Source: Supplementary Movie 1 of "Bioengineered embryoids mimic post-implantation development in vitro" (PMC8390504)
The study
The authors grow mouse embryonic stem cells (ESCs) into epiblast-like (EPI) aggregates and trophoblast stem cells (TSCs) into separate aggregates in hydrogel microwells. At 72–75 h they place one of each together in a low-attachment U-bottom well in serum-free N2B27 medium, giving structures called EpiTS embryoids. They test how aggregate size, epithelial organisation and signalling affect their development.

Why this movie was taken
It is one of four movies comparing starting cell numbers; this one is the 25 ESC/25 TSC per well condition. Brightfield (grey) shows the whole structure. Green is GFP in the TSCs; red is a T/Bra (Brachyury):mCherry reporter in the ESCs, a marker of primitive streak and early mesoderm. The ESC line also carries a Sox1:GFP reporter, but the authors describe green here as TSCs. One image every 2 h; the printed clock, in hours of culture, runs from 76 to 144 h. Scale bar 200 µm.

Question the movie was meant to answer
Does T/Bra reporter signal change over time in this size condition, and if so when and where, and how do the two aggregates behave?

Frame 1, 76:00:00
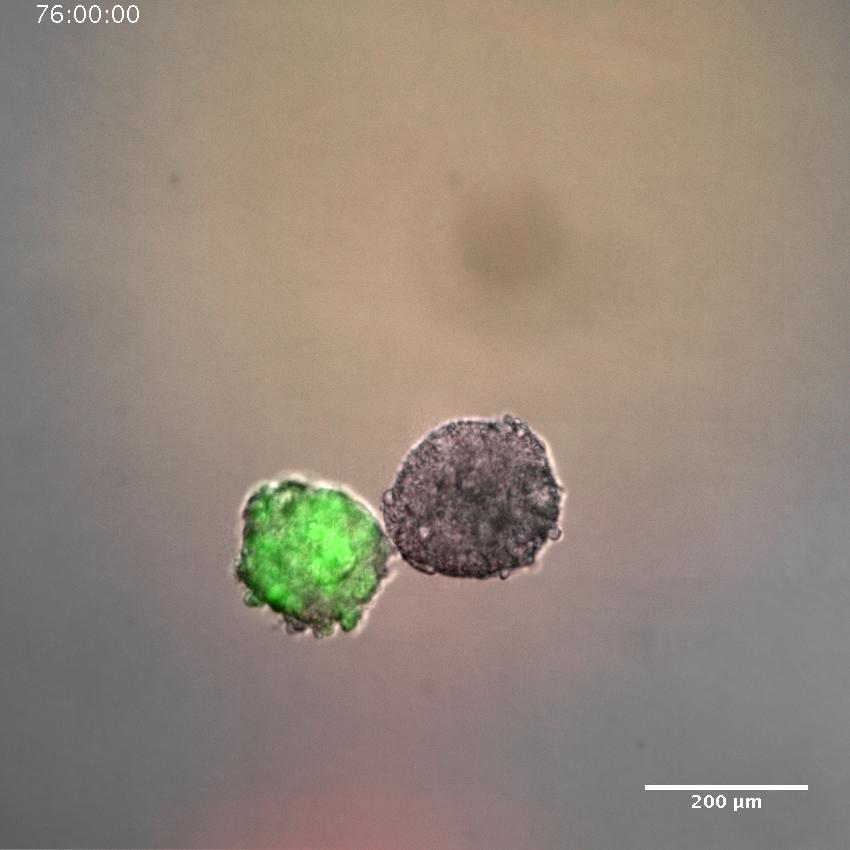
The two aggregates rebuild, in simplified form, the pairing of epiblast and extraembryonic ectoderm in the early post-implantation mouse embryo. There, extraembryonic ectoderm sends BMP4 and helps activate Nodal, and together with Wnt3 these signals switch on Brachyury in posterior epiblast, where cells leave the epithelium as primitive streak and mesoderm. No visceral endoderm, the embryo's source of anterior inhibitors, has been added here, so the experiment asks whether ESC-derived epiblast-like cells beside TSCs can turn on T/Bra, and whether they do so everywhere or at one pole.

At 76 h, a few hours after pairing, the aggregates have met but not merged: they touch at one narrow point and each keeps its own rounded outline. The EPI aggregate, about 210 µm across, has a fairly smooth, compact border, consistent with an epithelial surface, though brightfield cannot show polarity or a lumen; the few round cells on its edge are probably loosely attached or dying. The TSC aggregate is slightly smaller and lumpier, with uneven GFP, suggesting weaker compaction and variable expression or depth. T/Bra reporter shows no distinct domain, only a faint uniform tint close to background, so mesoderm specification has not visibly begun.

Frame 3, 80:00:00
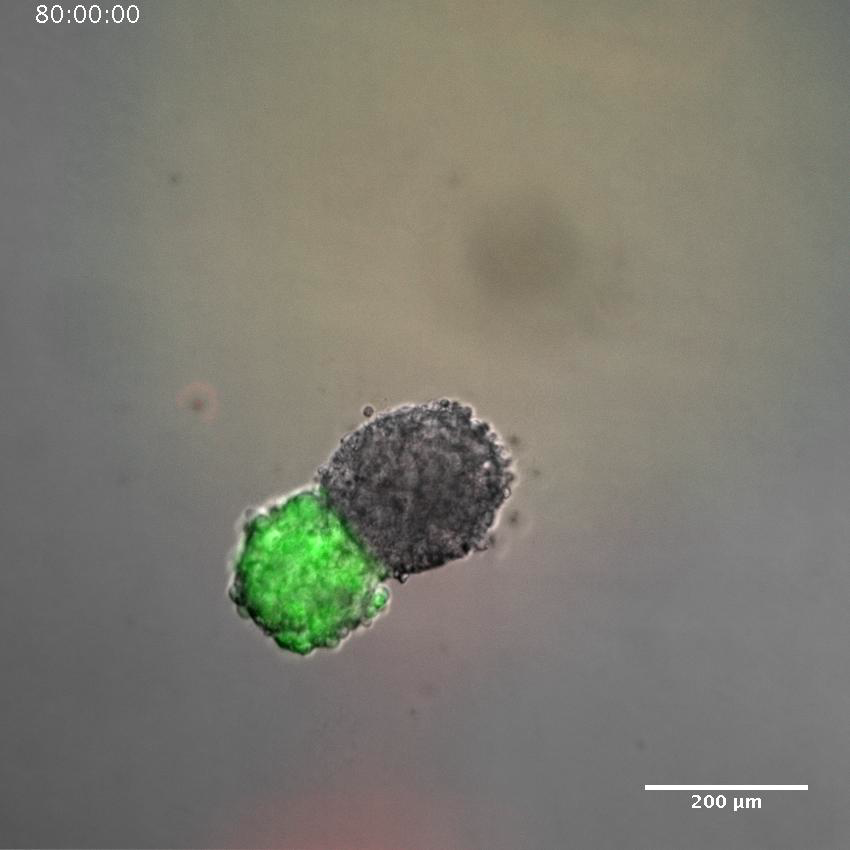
The two aggregates are adhering and zippering together, much as two liquid drops spread on each other when cell–cell adhesion outweighs surface tension. Most of the widening came in the first two hours; by 80 h the narrow contact has become a nearly straight interface about 130 µm long, and the pair has drawn together into one compact body. E-cadherin, which mouse ESCs and TSCs both typically express, probably drives this. GFP stops sharply at the interface, so the TSCs and EPI cells have joined without visible mixing, and the EPI cells now have a broad face through which short-range TSC signals could act.

The EPI aggregate's free surface, especially away from the TSCs, carries more rounded cells, with a few loose nearby, probably shed or dying. T/Bra reporter still shows no domain: the faint earlier tint faded along with the surrounding medium, so it was background. Contact has therefore preceded any detectable mesoderm programme.

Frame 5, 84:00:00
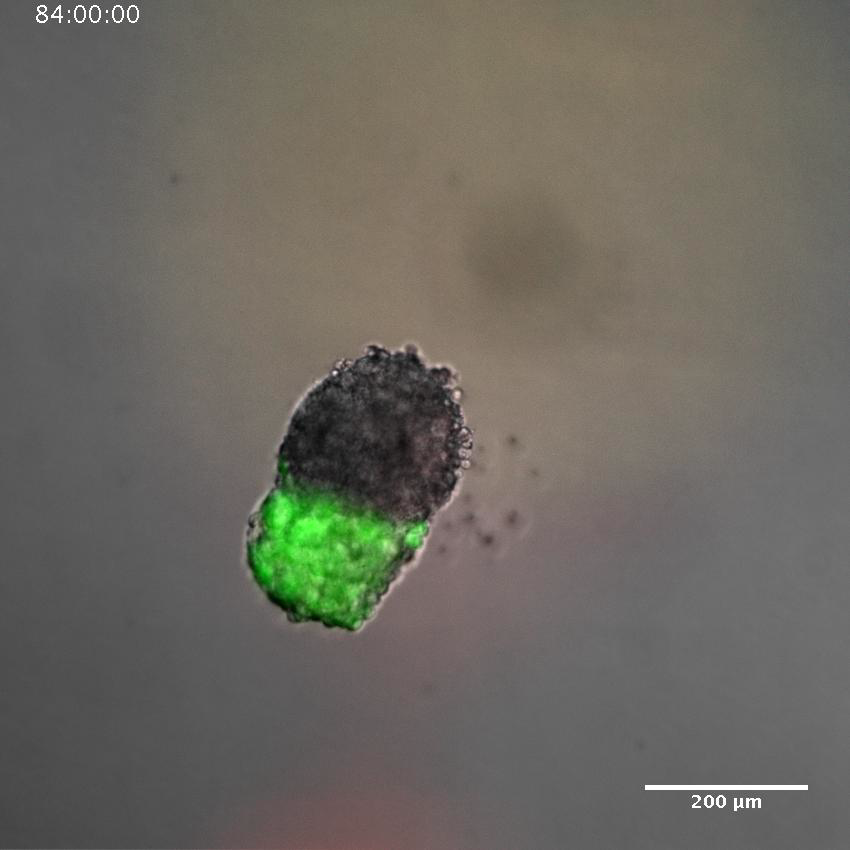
The EPI and TSC aggregates are still spreading on each other, now rounding into one elongated body. The interface grows from about 130 to 185 µm, mostly after 82 h, nearly the width of the EPI aggregate. The notch between them has largely filled, and a small GFP-positive cluster that bulged beside it now sits flush at the interface's edge. At the opposite edge, a few TSCs reach a short way along the EPI flank. Adhesion and tissue tension probably drive this, though the pair also turned in the well, so viewing angle may add to the apparent gain. GFP remains segregated, with a slightly softer border that could reflect tilt rather than mixing.

Rounded cells persist on the EPI tip and one flank, while the other is smoother. Loose cells stayed behind as the embryoid moved, confirming they had detached.

A very faint T/Bra tint appears inside the rougher EPI flank, too close to background to call onset.

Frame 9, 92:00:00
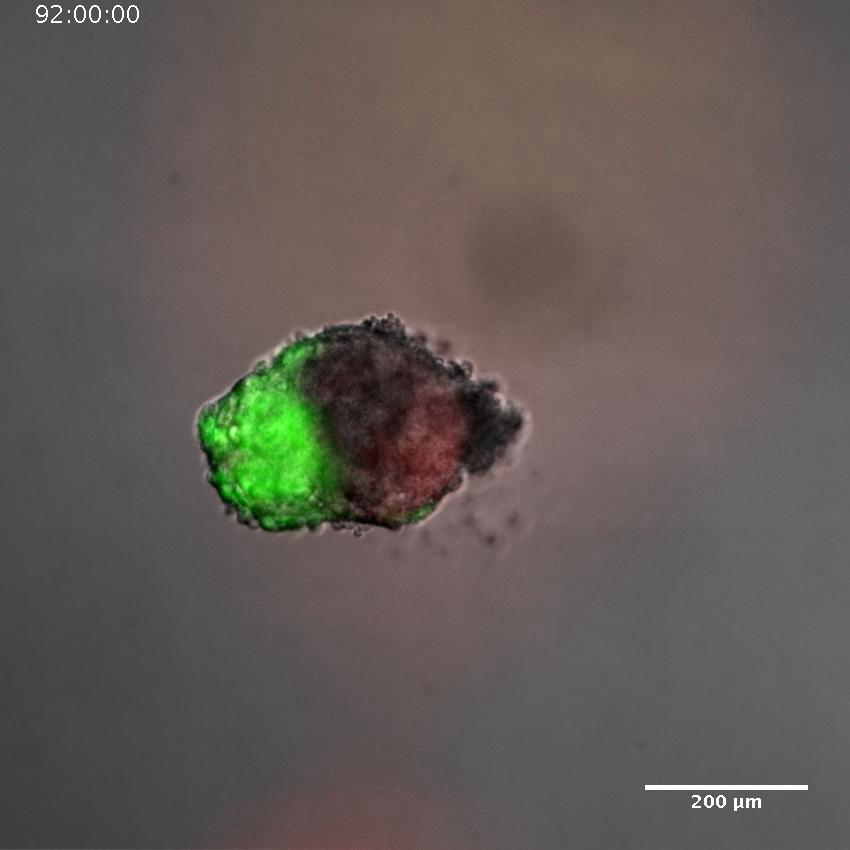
The EPI cells are now switching on T/Bra on one side, so symmetry breaks before the whole aggregate responds. Reporter signal builds in the once-rougher flank, is distinct by 88 h and strongest at 92 h, filling a domain roughly 120 µm wide in the EPI half away from the TSCs; the faint tint at 84 h was therefore probably real onset. mCherry takes time to mature, so transcription likely began earlier. In the embryo, Wnt and Nodal drive T/Bra, and gastruloids can polarise it without extraembryonic tissue. Here the main TSC face borders little signal, which argues against a simple short-range gradient, although projection could mislead.

TSCs spread along both EPI flanks, and one thin GFP-positive patch, probably the former interface cluster, now borders the T/Bra domain. It could supply local signal, but this is only a correlation.

From 90 h, reporter-negative cells gather as a dark, loose clump at the EPI tip, more likely extruded or dying cells than migrating mesoderm.

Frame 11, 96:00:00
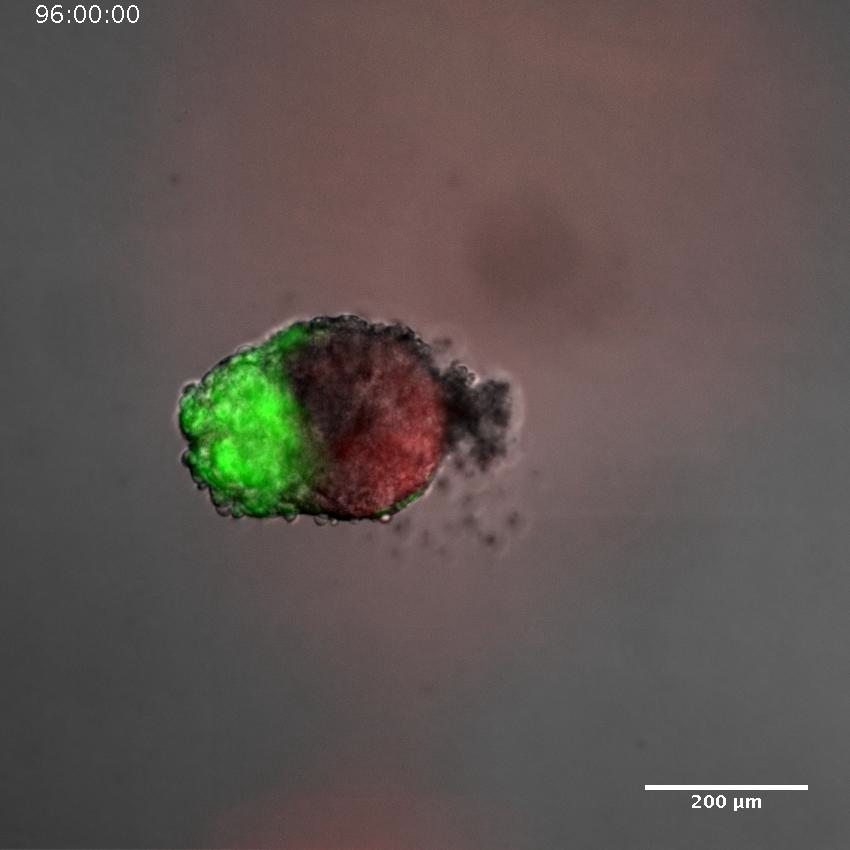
T/Bra expression is strengthening and spreading through the EPI cells while staying polarised. Nearly all of the gain comes by 94 h, when the reporter is roughly half again as bright, occupies most of the EPI flank where it began, extends along the border away from the TSCs and comes close to one corner of the TSC interface. EPI cells along the rest of that interface stay dim. At 96 h almost nothing differs, down to the positions of individual surface cells, so that image was probably taken soon after the 94 h one and does not show a real pause. The surrounding background stayed steady, so the gain belongs to the EPI tissue. So fast a spread suggests that more cells are switching on T/Bra, or that mCherry is maturing in cells already committed, rather than growth of a founder clone. Wnt and Nodal feedback, known from the embryo, could recruit neighbours. The thin GFP-positive strip still lines the T/Bra domain, so a local TSC contribution remains possible.

The EPI aggregate is rounding up with a smoother outline, and the dark clump is now joined to it by a narrower neck. The clump remains T/Bra-negative and is loosening, which strengthens the case for shed cells over emigrating mesoderm.

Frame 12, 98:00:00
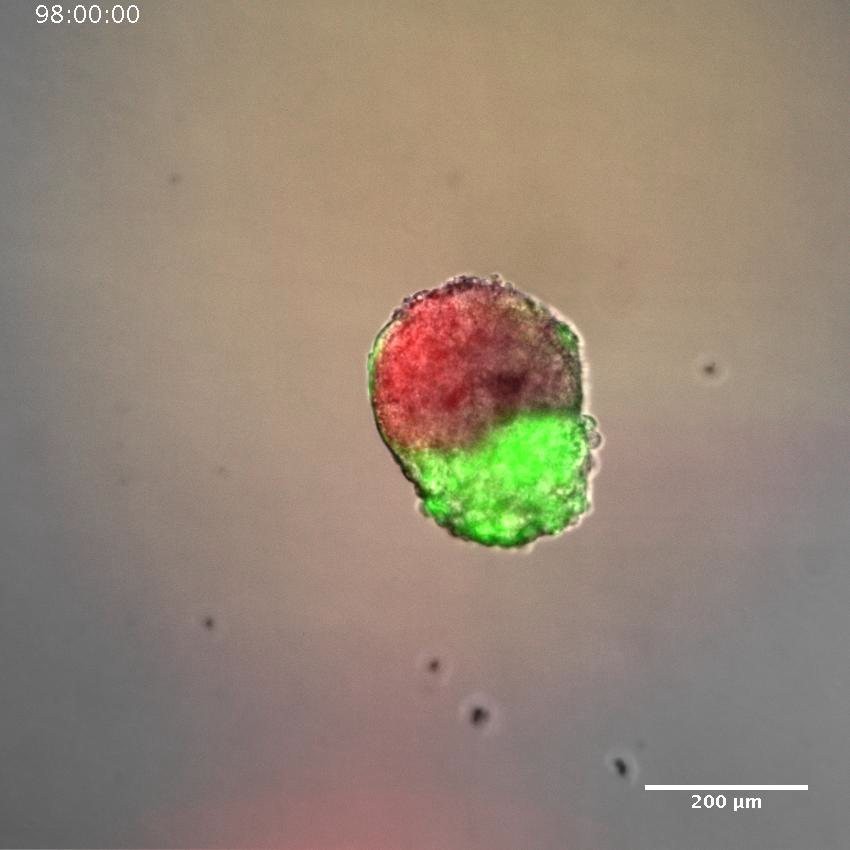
The embryoid has kept its T/Bra polarity through an abrupt disturbance, so the asymmetry belongs to the EPI tissue itself and not to its position in the well. The embryoid turned and apparently flipped over: the T/Bra flank is now on the opposite side of the EPI–TSC axis, but still lined by the thin GFP-positive strip. That shared landmark makes flipping more likely than T/Bra switching flanks. The dark clump and most loose cells vanished at the same time, probably washed off during a medium change, which the abruptly brighter background also fits. Their easy loss, with the EPI aggregate left intact, further supports shed or dying cells.

T/Bra reporter is clearly brighter and reaches one corner of the TSC interface, while EPI cells toward the other flank stay dimmer. The EPI signal rose about twice as much as the surrounding background, so expression is still rising, although the new viewing angle makes the amount uncertain. Because the 96 h image nearly repeated 94 h, more than two hours of expression may lie behind this step. Small GFP patches on the dimmer flank could be spreading TSCs or Sox1:GFP-expressing EPI cells; this frame cannot distinguish them.

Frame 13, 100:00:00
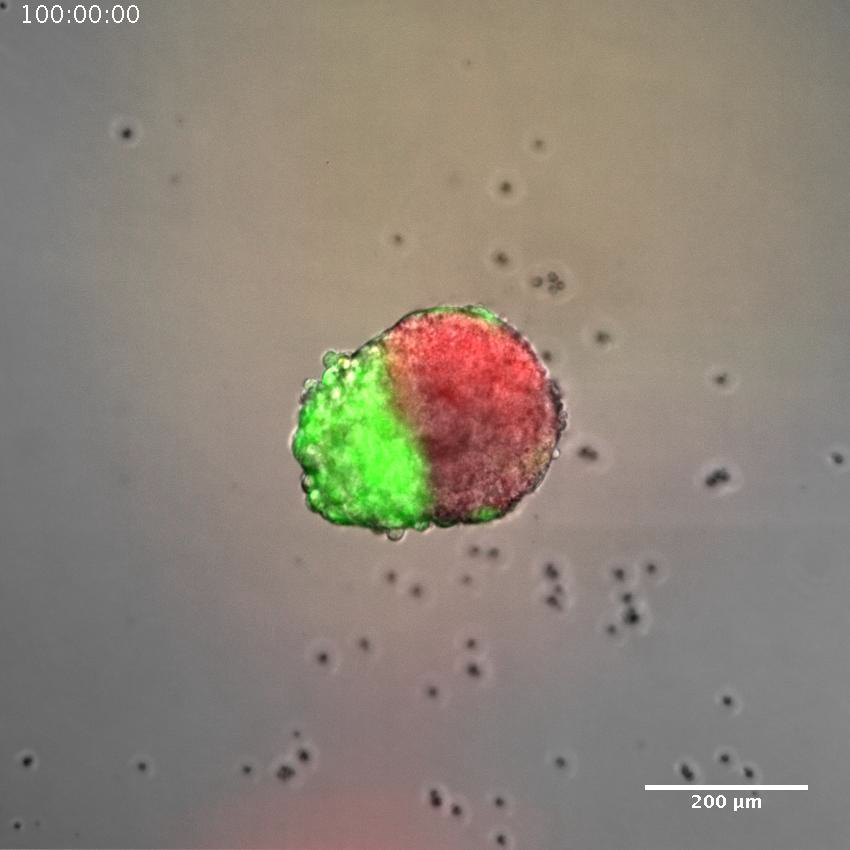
T/Bra expression is spreading from its original flank across the EPI aggregate while keeping its polarity. The embryoid has turned about a quarter-turn without flipping: the thin GFP-positive strip still lines the T/Bra flank, and the small GFP patch still sits on the dimmer flank. Bright reporter now fills roughly half the EPI area, runs further along the border away from the TSCs and lies against about half of the TSC interface, with only a weak signal beyond. The surrounding background has dropped since 98 h while the EPI signal rose slightly, so the gain is real, although some tilt is possible. Neighbours may be joining through Wnt/Nodal feedback, or mCherry may be maturing in cells already committed; the movie cannot separate these.

The TSCs remain a lumpy, coherent mass behind a sharp interface, so T/Bra expansion has not been accompanied by obvious mixing.

Small, reporter-negative cells or fragments now lie scattered around the well. At least part of the lost clump was therefore probably suspended and resettled, not removed as I suggested at 98 h.

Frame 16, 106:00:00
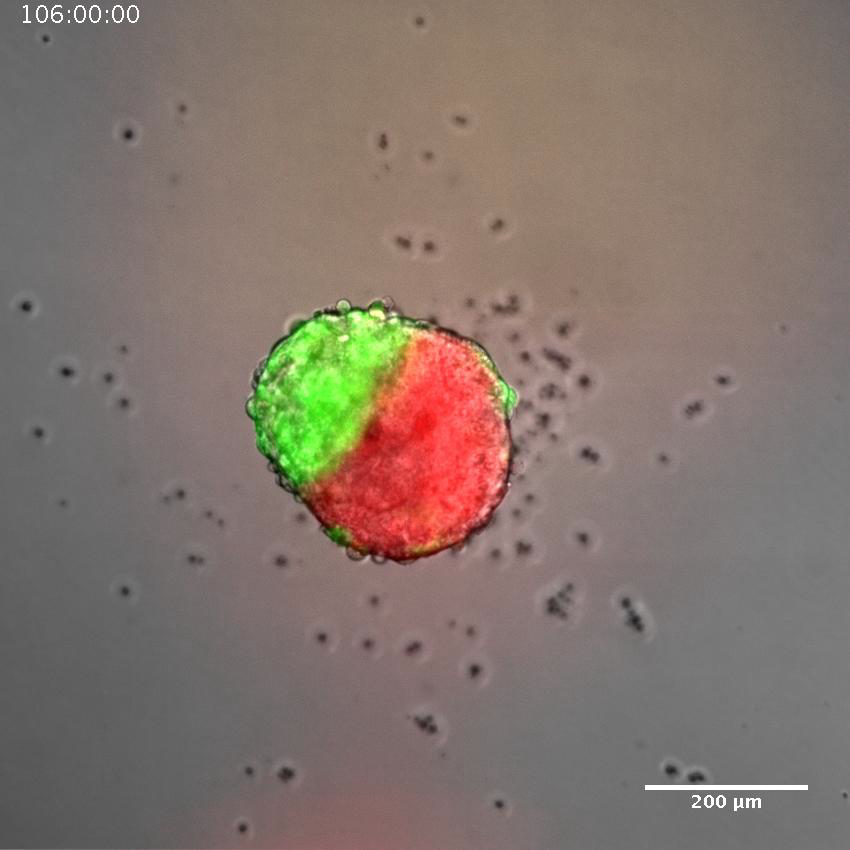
T/Bra expression is now spreading through nearly the whole EPI aggregate, so the one-sided pattern is fading into a shallow gradient. By 102 to 104 h the reporter has advanced from its original flank around the border away from the TSCs. The opposite flank then fills in, mostly by 106 h, leaving only somewhat dimmer EPI tissue along part of the TSC interface. This order again argues against a simple short-range TSC signal switching on nearest neighbours first. Wnt/Nodal relay between EPI cells, without visceral endoderm inhibitors to restrain it, is one plausible cause. Long-lived mCherry could also flatten the pattern while hiding any cells that have stopped transcribing T/Bra.

The embryoid turned again by 106 h, but both GFP landmarks turned with it, so rotation alone does not explain the spread. The notch between the tissues has smoothed into a rounder body, while their boundary remains sharp. The thin GFP-positive strip has gathered into a small bump on the EPI surface, possibly cells rounding up instead of integrating.

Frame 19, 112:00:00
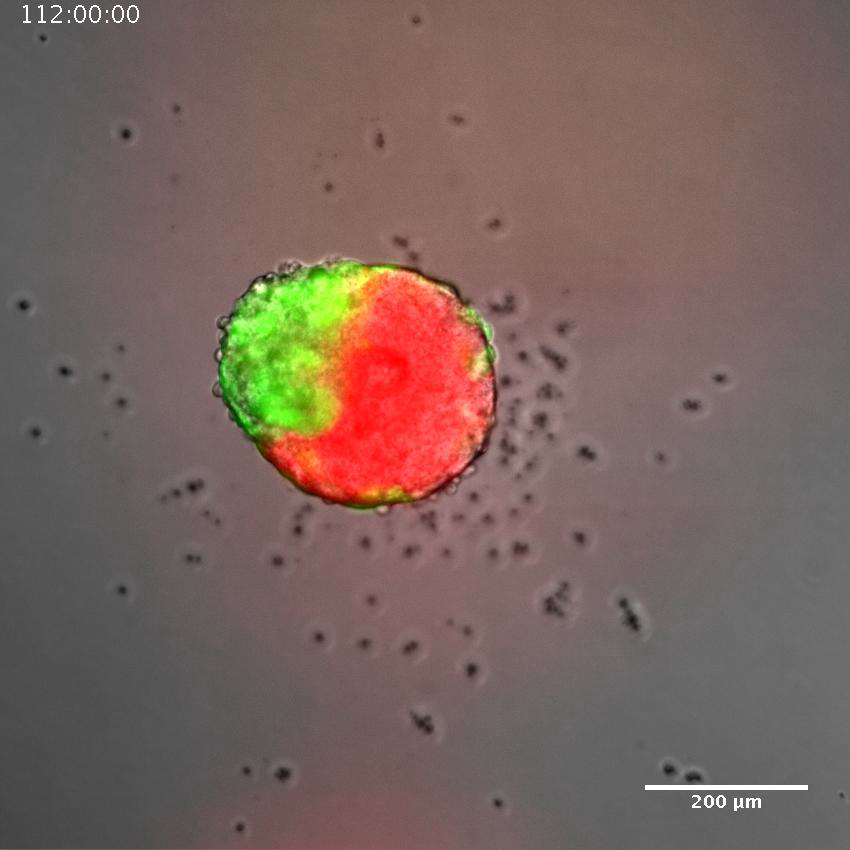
T/Bra expression has now spread through virtually the whole EPI aggregate, and the one-sided pattern is gone. The dimmer tissue along the TSC interface brightens by 108 h and matches its surroundings by 110 to 112 h, so cells facing the TSCs are among the last to gain strong reporter. Signal is now densest in the EPI core near that interface, perhaps because the tissue is thickest there. Near-saturated mCherry, which is also long-lived, could hide remaining differences or falling transcription.

The boundary is remodelling too. EPI tissue bulges into the once-straight interface, while the TSCs form a rounded lobe that EPI cells begin to flank. Changing adhesion or tension as EPI cells enter a mesoderm-like state could cause this, but tilt may contribute. The mixed-signal fringe may be overlap in depth, not intermingling.

The GFP-positive surface bump flattens back into a thin layer, weakening my suggestion that it was failing to integrate. Other thin GFP patches on the EPI surface may be spreading TSCs or Sox1:GFP-expressing EPI cells.

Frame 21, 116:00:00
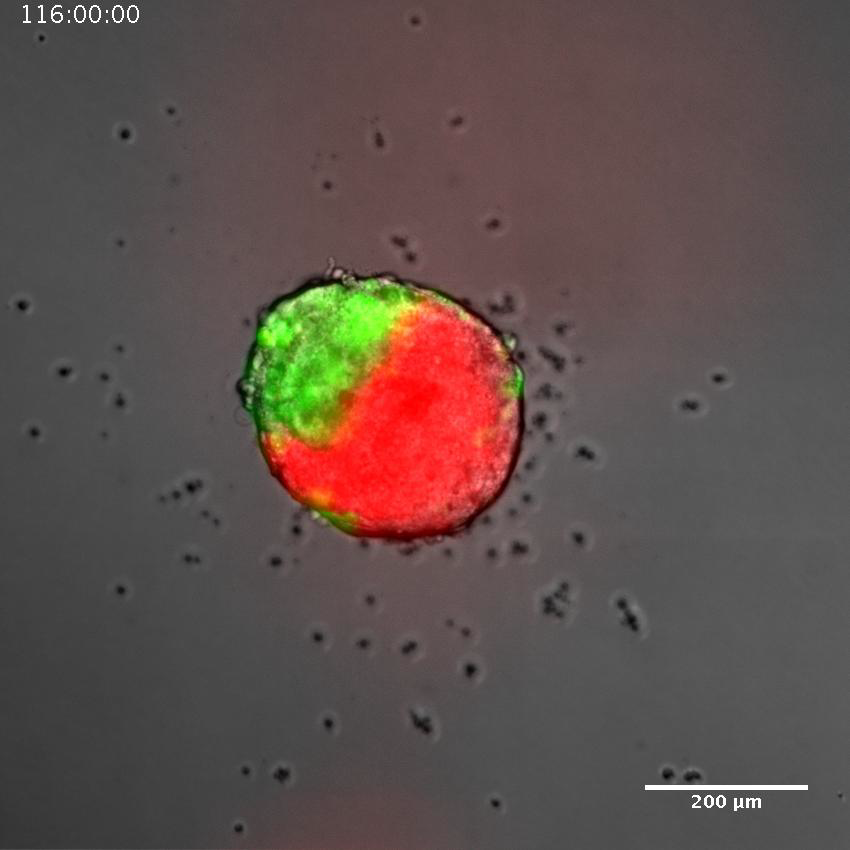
T/Bra expression is now holding across the EPI aggregate instead of gaining new territory. The reporter stays strong as the background fades, so the EPI signal is genuine. It remains densest toward the core. The rim farthest from the TSCs looks dimmer and mottled, which could mean thinner tissue or early loss of T/Bra, but long-lived mCherry makes a transcriptional change hard to see.

The two tissues are rounding into a single body about 340 µm across. The remaining notch beside the TSC lobe is gone by 116 h, and T/Bra-positive tissue still flanks the lobe's tip. Tissue surface tension probably drives this, perhaps with EPI growth, since the TSCs occupy a slightly smaller share of the outline. A small rotation, shared by the GFP surface patches, could contribute. The TSC boundary remains distinct, so the tissues join without obvious mixing. GFP looks patchier within the TSCs, but this could reflect focus as much as altered expression.

